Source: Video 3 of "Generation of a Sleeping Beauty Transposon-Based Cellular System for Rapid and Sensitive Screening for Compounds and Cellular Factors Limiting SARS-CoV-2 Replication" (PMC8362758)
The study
The authors build a human lung-derived cell line, A549-AT, by stably adding the SARS-CoV-2 entry receptor ACE2 and the protease TMPRSS2 to A549 cells. They compare it with the human colon-derived line Caco2 as a host for SARS-CoV-2, using automated live imaging of the cell layer.

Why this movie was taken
It is one of three time-lapse movies of cells in culture wells given SARS-CoV-2. Movies 2 and 3 are cited together in a comparison of Caco2 with A549-AT, and no caption says which line this file shows, so the cell type is unsure. The virus is probably isolate FFM1; the dose is not stated for this movie. The view is a single greyscale transmitted-light field at the centre of one well, taken with a 10x objective in a plate reader at 37°C and 5% CO2. No fluorescent marker is shown. Black bars at the sides are not image. Frame interval, total duration and scale are not given.

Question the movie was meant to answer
Does the appearance of the cell layer change over time after the virus is added, and if so how, when and where in the field?

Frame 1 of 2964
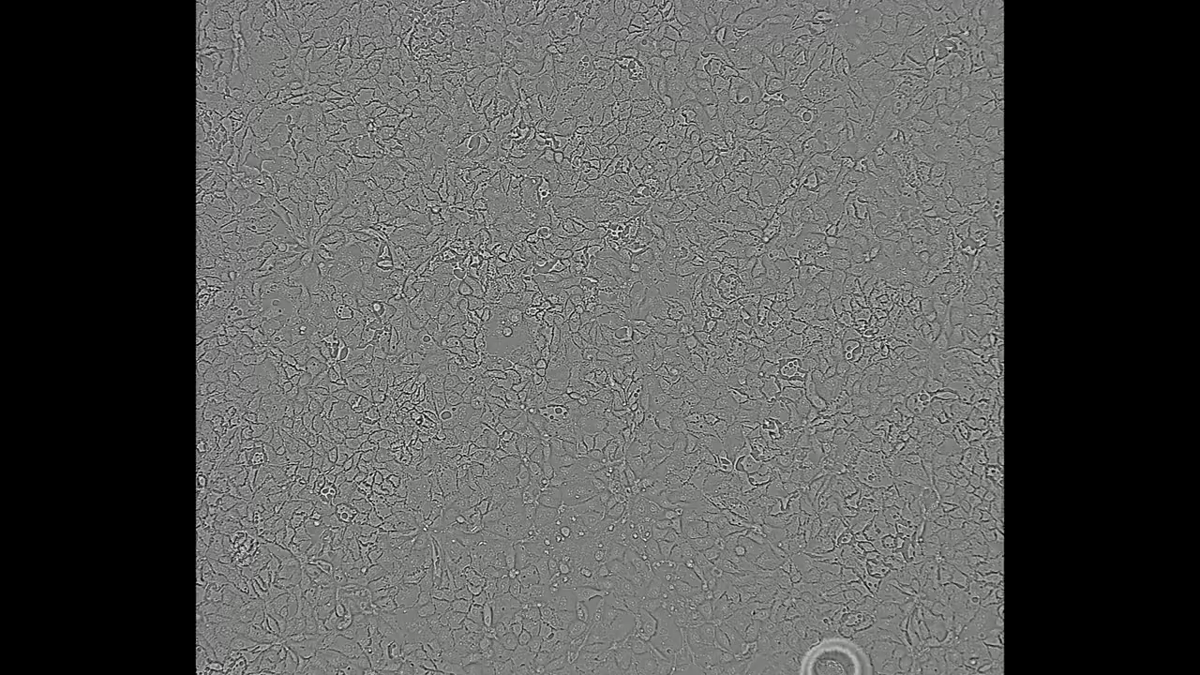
This is a living epithelial sheet, probably either Caco2 or A549-AT, about to show whether it can withstand SARS-CoV-2. In both lines, as known from other work, spike binds ACE2 on the cell surface and TMPRSS2 cleaves spike so that the viral and cell membranes fuse; without enough TMPRSS2, entry falls back on endosomes and cathepsins. The viral RNA then takes over translation and builds replication organelles from ER membrane. Spike reaching the surface of an infected cell can also fuse it with its neighbours into syncytia. Death, rounding and detachment, or fusion, would be the visible cytopathic effect.

At the start the layer is nearly confluent and still attached. Most cells are flattened and pressed together as polygons, their borders outlined by refraction, while others are elongated, some fanning out around smooth patches that could be very thin cells or small gaps. Scattered cells contain large round vacuoles, and a few small rounded bodies, probably dividing, dying or loose cells, cluster in the lower central part of the layer. With so little time-course evidence, I would take these as the culture's baseline heterogeneity rather than viral damage. Infection itself is invisible without a marker, so only later changes in shape, adhesion or cell fusion can reveal it.

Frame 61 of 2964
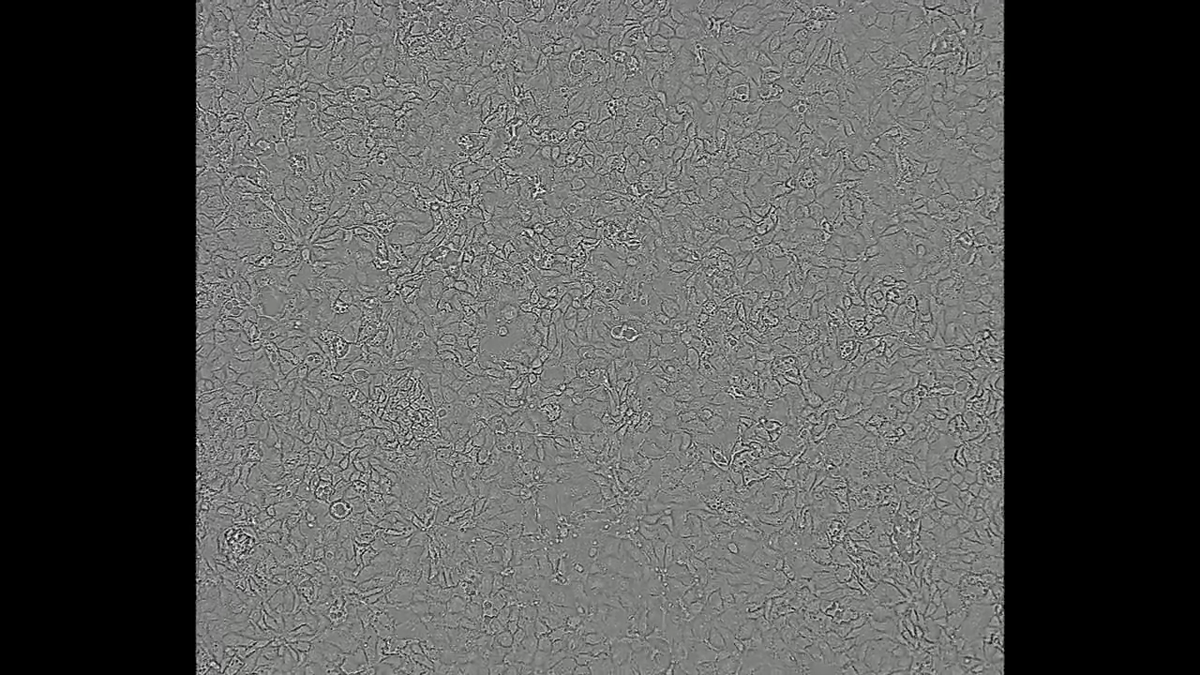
The epithelial layer keeps its hold on the substrate and its neighbours while individual cells remodel, so nothing yet looks like widespread killing. The fan of elongated cells around a common centre persists, and the nearby smooth patches do not open into a spreading bare area.

The clearest local trend is more granular, vacuole-filled cells, especially beside and below the fan, where they gather into small clusters by the later frames. Swollen endosomes or stressed organelles could produce this, and virus-driven membrane remodelling is one possible cause. Ordinary vacuolation or crowding in an ageing culture fits as well, and a focus shift could exaggerate the texture.

Within one smooth patch, a ring-shaped outline widens, becomes irregular and then merges into the patch. This is probably a large vacuole or fluid blister opening or collapsing, or a small gap changing shape. Cells have not clearly fused, and the vacuoles alone cannot tell us which are infected.

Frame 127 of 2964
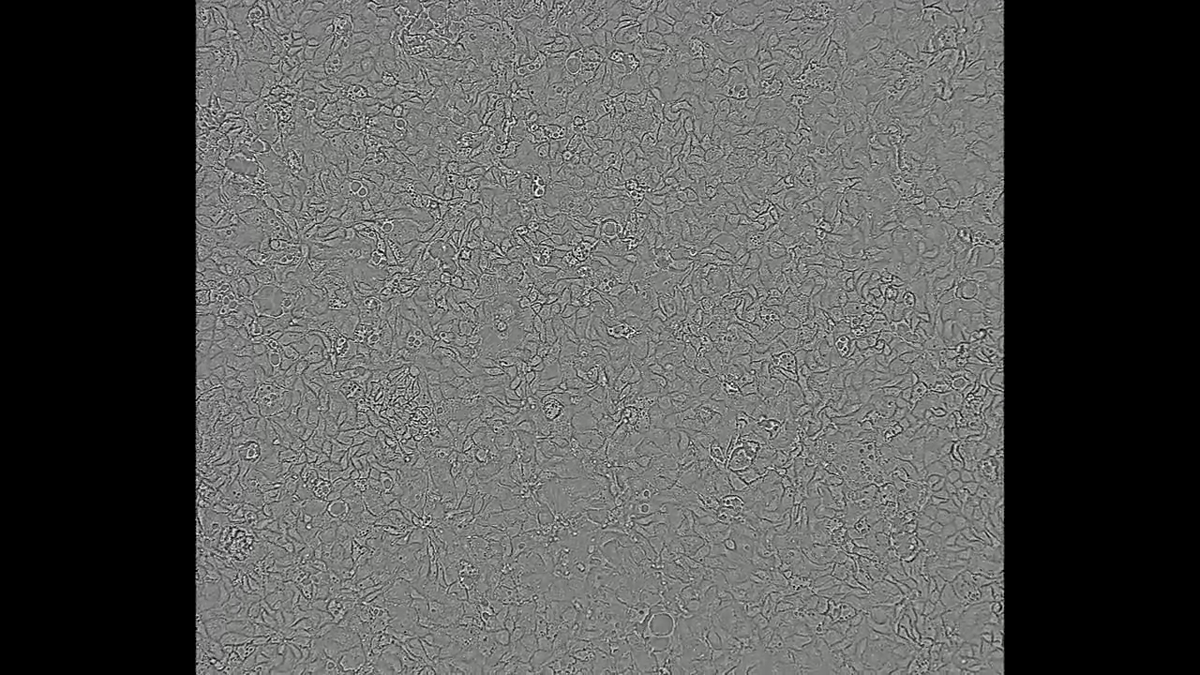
Individual cells, or small pockets between or beneath them, are probably filling with fluid while the sheet as a whole stays attached. Large, clear, thin-rimmed rings become more common: above the cell fan one ring appears first and a second then forms against it, and a much larger one develops low in the layer. Vacuoles can grow this way by fusing with each other and drawing in water after ions. Transporting epithelia such as Caco2 can also pump fluid into lumens or domes, and some of the smooth patches may be such pockets rather than thin cells or gaps.

Near the edge of the field, one clear patch sharpens by mid-interval and then persists without stripping away its neighbours. The fan loosens slightly.

The rings are scattered, not spreading from one focus as a cell-to-cell infection might. Viral stress remains possible, but ordinary vacuolation or fluid transport explains this equally well. No clear syncytium or wave of detachment is visible.

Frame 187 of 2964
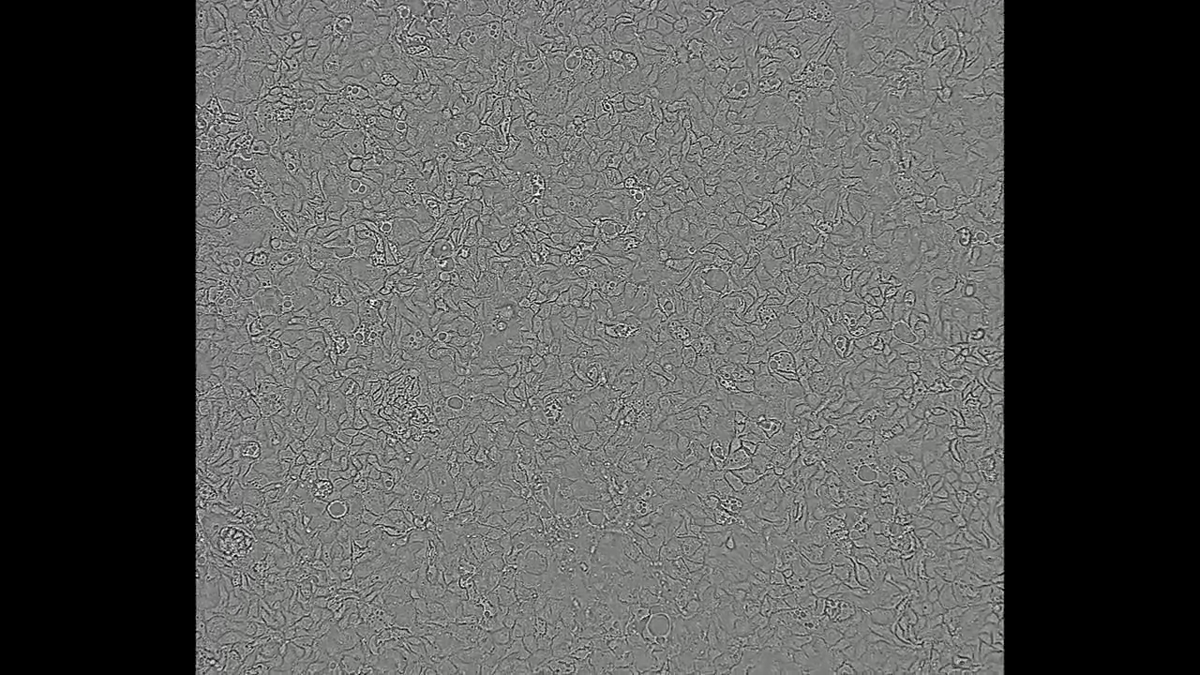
The sheet keeps turning over fluid-filled spaces without losing cells: some pockets empty while others fill. The sharp clear patch near the edge of the layer, which I said persisted, holds its size for most of the interval and then vanishes quickly, leaving cell-textured sheet in its place. Cells crawling in to seal a bare gap would be expected to narrow it gradually, so this looks more like a blister or dome losing its fluid through a leak, although rapid sealing remains possible. A larger rounded pocket below the fan shrinks more slowly, perhaps by leakage or reabsorption.

Meanwhile, a new ring forms beside the fan's centre and then stretches, and other rings appear in separate parts of the layer. Low near the edge, a granular cluster rounds into a sharply bounded, vacuole-packed body. This could be one swollen cell, a tight group or an early syncytium; nuclei cannot be counted here. This reversible, scattered turnover favours fluid handling over spreading viral damage, but does not exclude infection.

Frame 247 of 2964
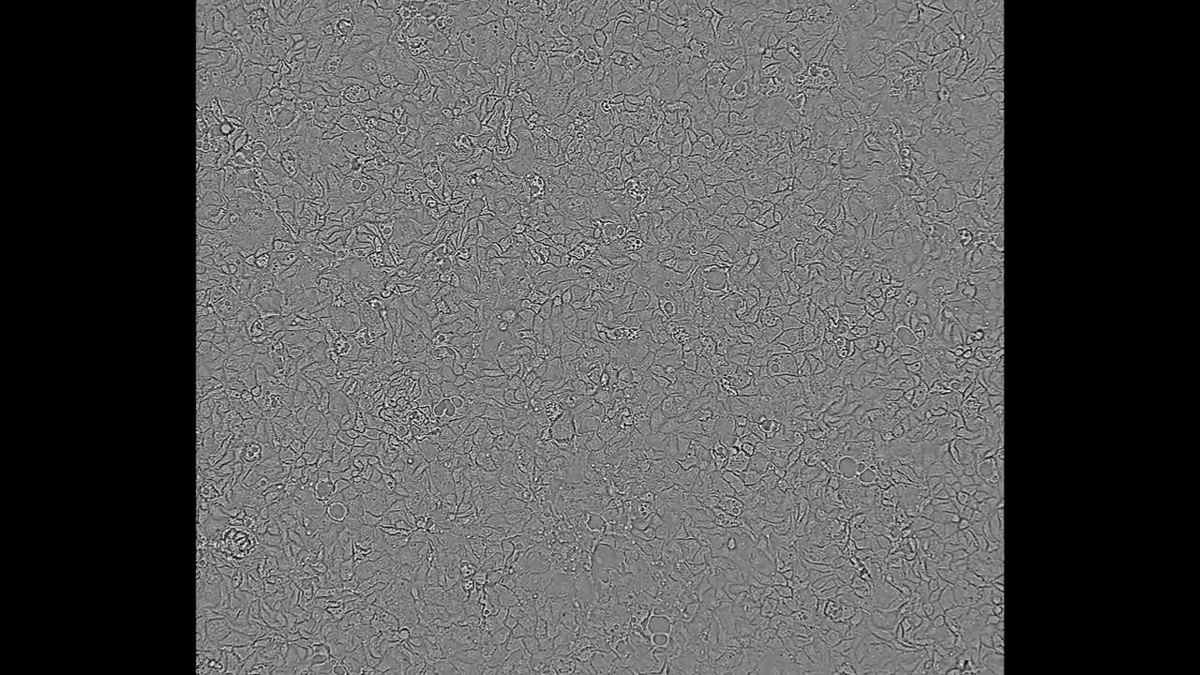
The sheet still handles fluid locally and reversibly, but clear compartments now more often sit pressed together instead of alone. Beside the ridged, crowded cluster of cells, a single round compartment gives way to a lobed pair. Another on the opposite side of the layer gains a neighbour of similar size, and the large ring low in the layer acquires a smaller one against it. Each pair keeps a dividing wall, so these are probably separate vacuoles or pockets swelling until they touch. Membrane fusion could follow, but I see no pair clearly merge.

Other compartments are lost: a dark-rimmed ring disappears about midway, while a similar one becomes prominent near the layer's edge. In the lower part of the layer, a spindle-shaped slit opens between cells, then narrows, as if contacts briefly parted under tension and closed again.

The vacuole-packed body near the edge persists without visibly absorbing its neighbours, which weakens the idea of an expanding syncytium. Widespread detachment remains absent, though infection without visible damage is still possible.

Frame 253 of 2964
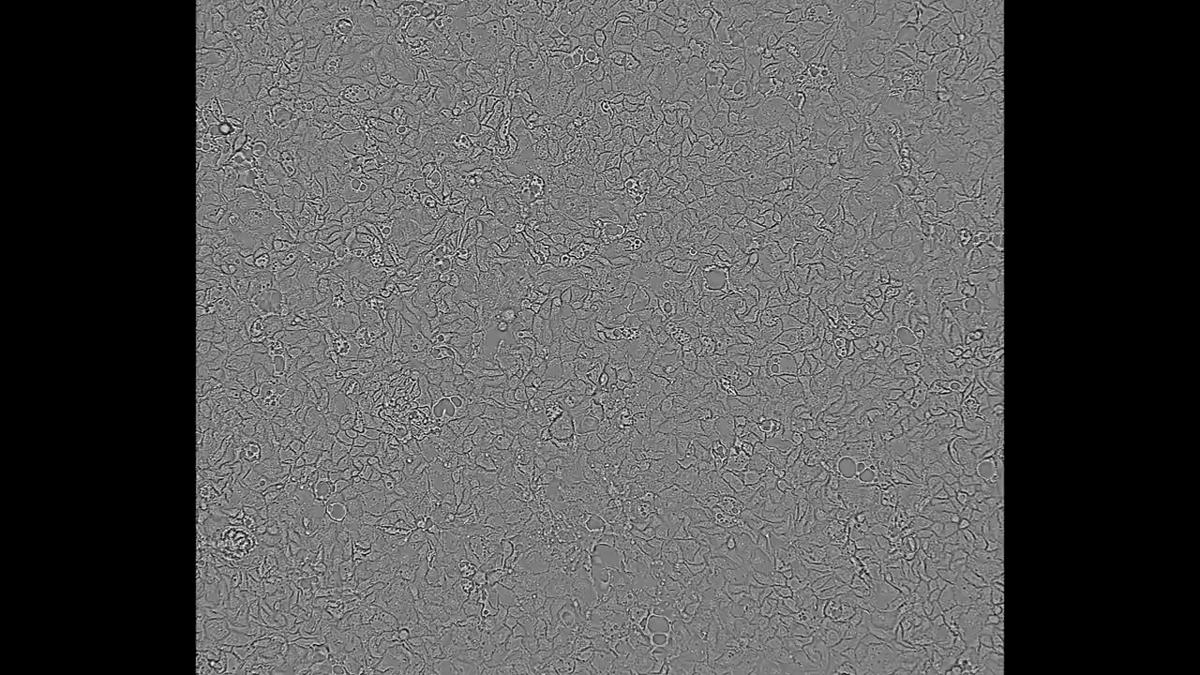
The sheet stays attached and continuous, and its fluid compartments barely change over this short stretch. Many small smooth areas look clearer together across the layer, but the same brief sharpening recurs every 250 frames and mostly fades within a few frames, so it comes from the video coding and says nothing about the cells. Cells have not shrunk or parted in unison, and no shared response needs explaining.

One local change looks real. A small oval compartment between cells below the ring near the layer's edge, already faintly present, becomes larger and more distinct, consistent with continued slow filling. A faint rounded outline near the large ring low in the layer shows up only with the sharpening, so it may be an older space or cell edge rather than a new pocket.

The neighbouring compartments keep their dividing walls, and the vacuole-packed body neither spreads nor bursts. Without rounding, fusion or detachment, nothing here counts as viral killing.

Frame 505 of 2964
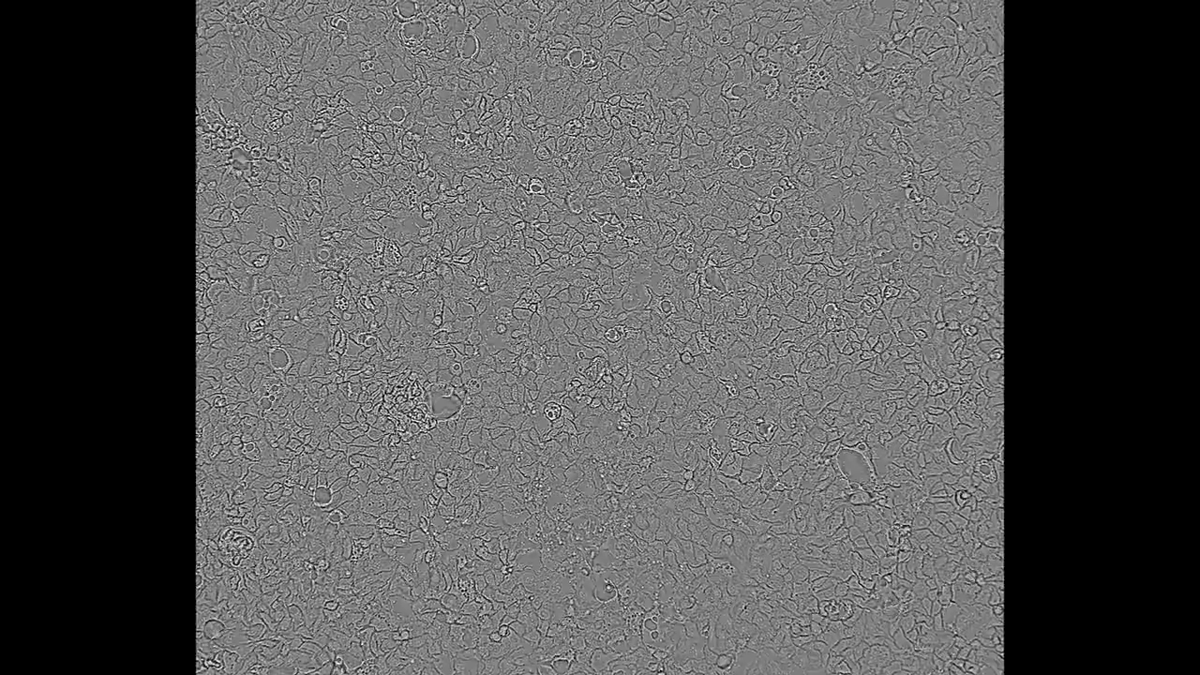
The sheet is consolidating fluid into fewer, larger compartments while its cells pack more tightly, the opposite of a layer coming apart. Beside the ridged cluster, the lobed group swells until about frame 450 into one broad cavity several cells wide, keeping only a small lobe at its edge. It then shrinks quickly, and by the end its rim is fading and its outline irregular, as if it were leaking or being reabsorbed. Partition loss is likely here, though one compartment may simply have outgrown the others.

On the opposite side the walled pair does not merge: both rings shrink away by about frame 375, a new pocket fills just below, and an elongated cavity with angular, cell-lined edges occupies the old site by the end. These pockets can evidently empty and refill at one place. Their size favours spaces between or beneath cells over single-cell vacuoles.

The paired rings low in the layer shrink to about half their width but persist, with a third small ring beside them, while a smooth patch near the fan closes. Many elongated cells give way to small polygons, probably through continued division and crowding. The vacuole-packed body persists without spreading, so there is no clear cytopathic front, although infection remains possible.

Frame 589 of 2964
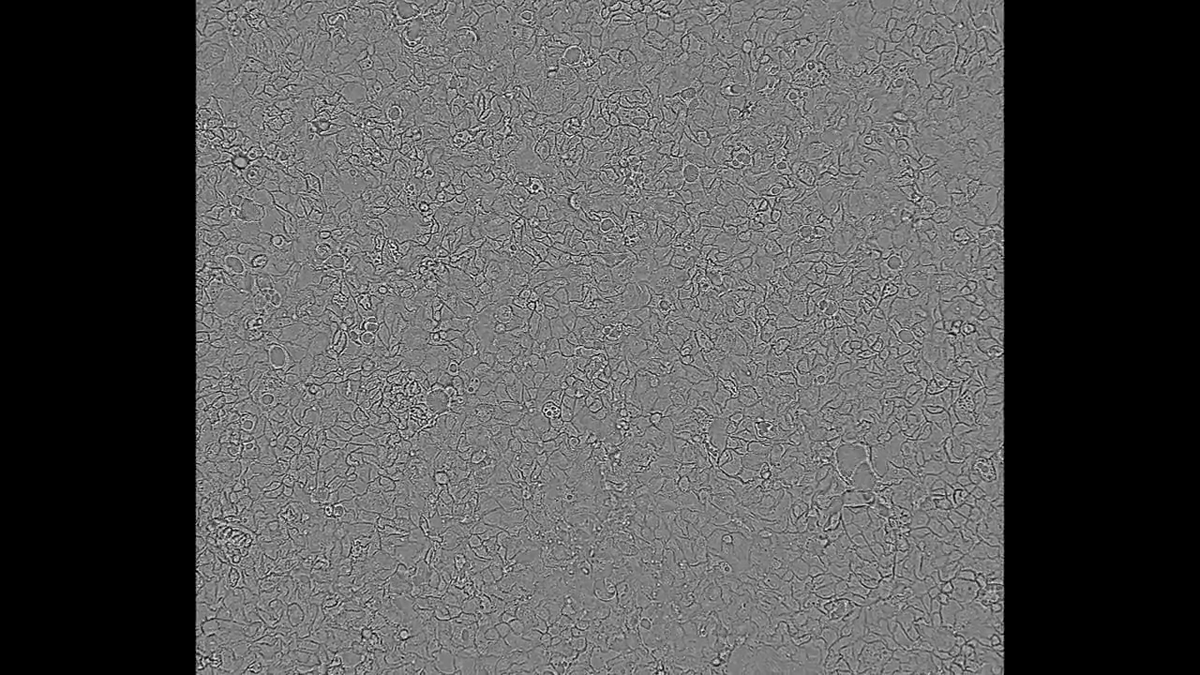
The sheet goes on filling and draining separate fluid spaces, and still shows no coordinated loss of cells. The broad cavity beside the ridged cluster shrinks gradually to a smaller, rounder pocket with a fainter rim, which fits the slow leak or reabsorption I suspected. The elongated cavity on the opposite side acquires thin internal walls late on and becomes several adjoining chambers. New pockets or cell edges have probably pushed in, although walls that were out of focus before are possible.

Elsewhere, a low ring near the layer's edge disappears and a small group of rings forms below the fan, so turnover remains scattered. The vacuole-packed body loses its round outline and becomes a ridged, irregular patch, probably as its cells or vacuoles flatten and rearrange; it does not visibly burst. Granules gather at the fan's hub, perhaps from local stress or crowding. Infection could contribute, but neither change spreads through neighbouring cells.

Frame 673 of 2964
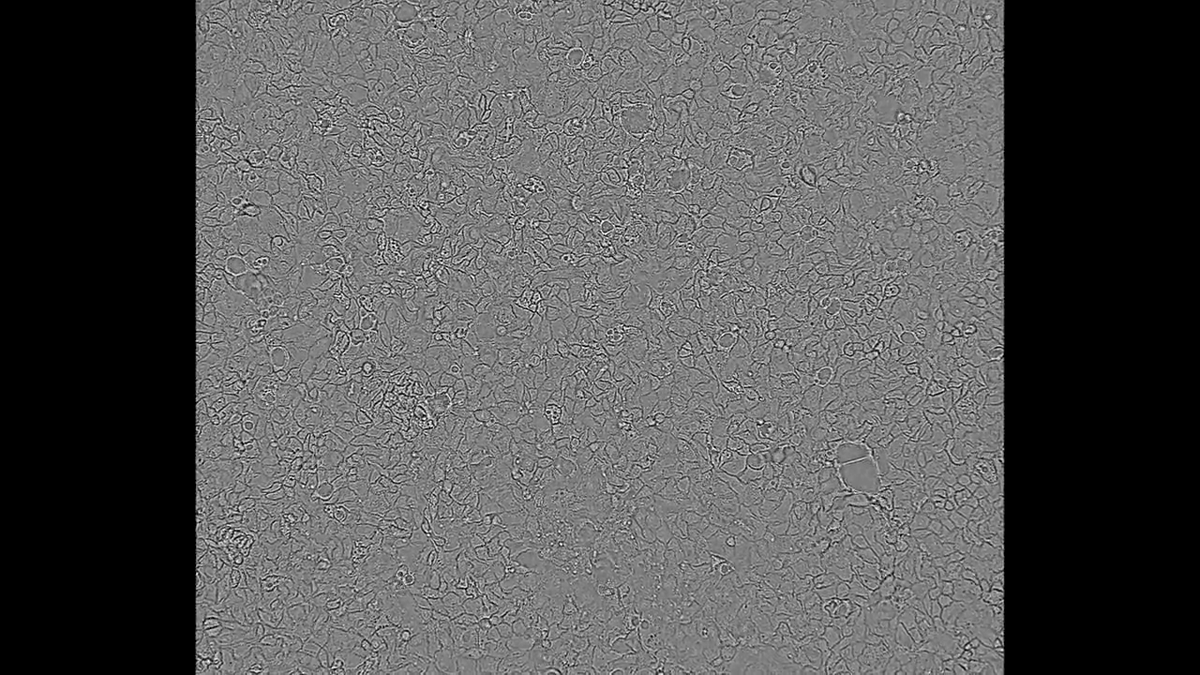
The sheet keeps exchanging fluid among separate pockets while its cells stay joined. In the elongated cavity opposite the ridged cluster, the untidy internal walls resolve early into one straight partition between two chambers. The partition stays whole but does not stay put: the lower chamber enlarges by about half while the upper one loses about two fifths of its area. Two compartments therefore press on a shared, tense boundary, perhaps a stretched cell or membrane, and the fuller one is pushing it back.

Near the opposite edge, a lobed group of small rings loses its outline as a broader smooth pocket opens against a persistent larger ring. The small compartments may have merged or drained beneath the cells. New rounded pockets also appear in the upper middle of the layer and beside the fan, whereas the pocket next to the ridged cluster becomes smaller and crumpled.

One dark-rimmed round body near the edge shrinks and flattens by mid-interval, leaving no hole; it could be a rounded cell respreading, a collapsing vacuole or a dying cell. These scattered changes show no spreading cell loss, though they cannot exclude infection.

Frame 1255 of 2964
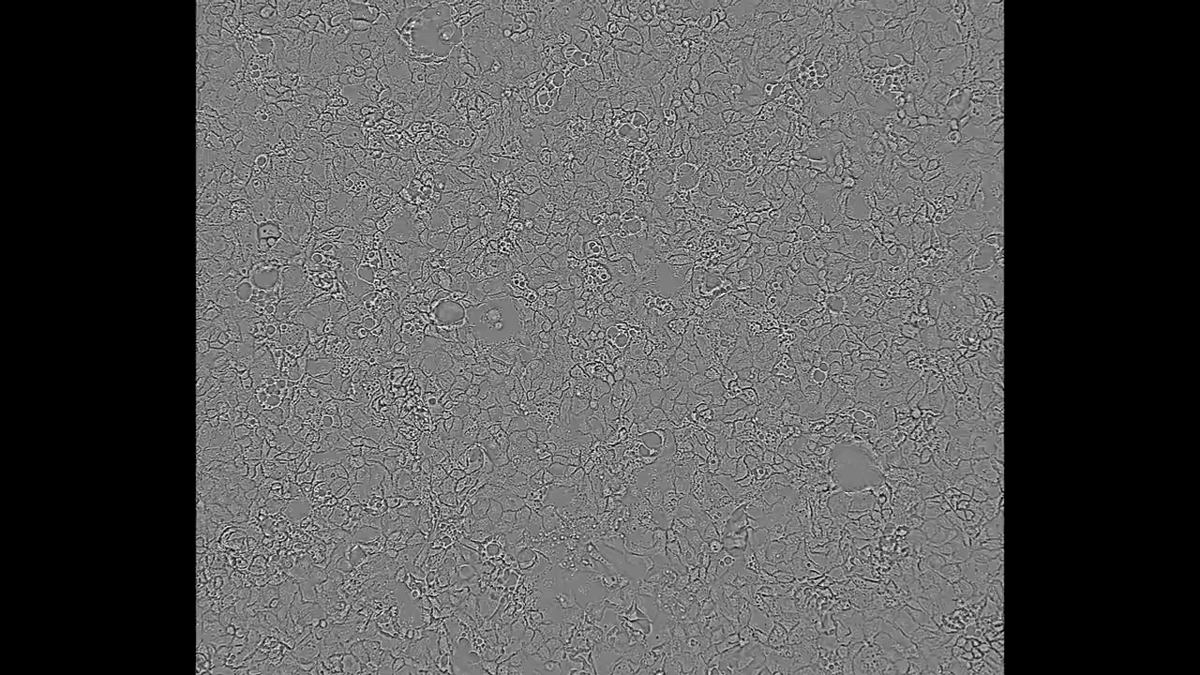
Vacuolation is now a layer-wide trend, while the sheet remains attached. Foam-like clusters of clear, thin-walled compartments have become common in many separate places. Near one edge, small rings gather into a larger cluster, while a neighbouring granular patch clears into a round compartment, probably as vacuoles merge or take up fluid. Osmotic swelling of endosomes or ER could explain this; infection-related stress is now more plausible, but ageing and crowding can also produce it.

Opposite the ridged cluster, two chambers have become one broad cavity without a visible rupture. The partition migrates steadily as the upper chamber shrinks to a cap and vanishes by about frame 890, and the survivor then grows to roughly twice the lower chamber's starting area. Fluid probably drained from one and collected in the other. At the upper border of the layer, neighbouring pockets likewise give way to one broad rimmed cavity late on.

Above the ridged cluster, a rounded compartment swells late beside a smooth patch with a few small round bodies at its centre. That patch barely expands once present. It could be a syncytium with gathered nuclei, or a fluid dome holding shed cells; its nuclei cannot be identified here. No advancing front of detachment is visible.

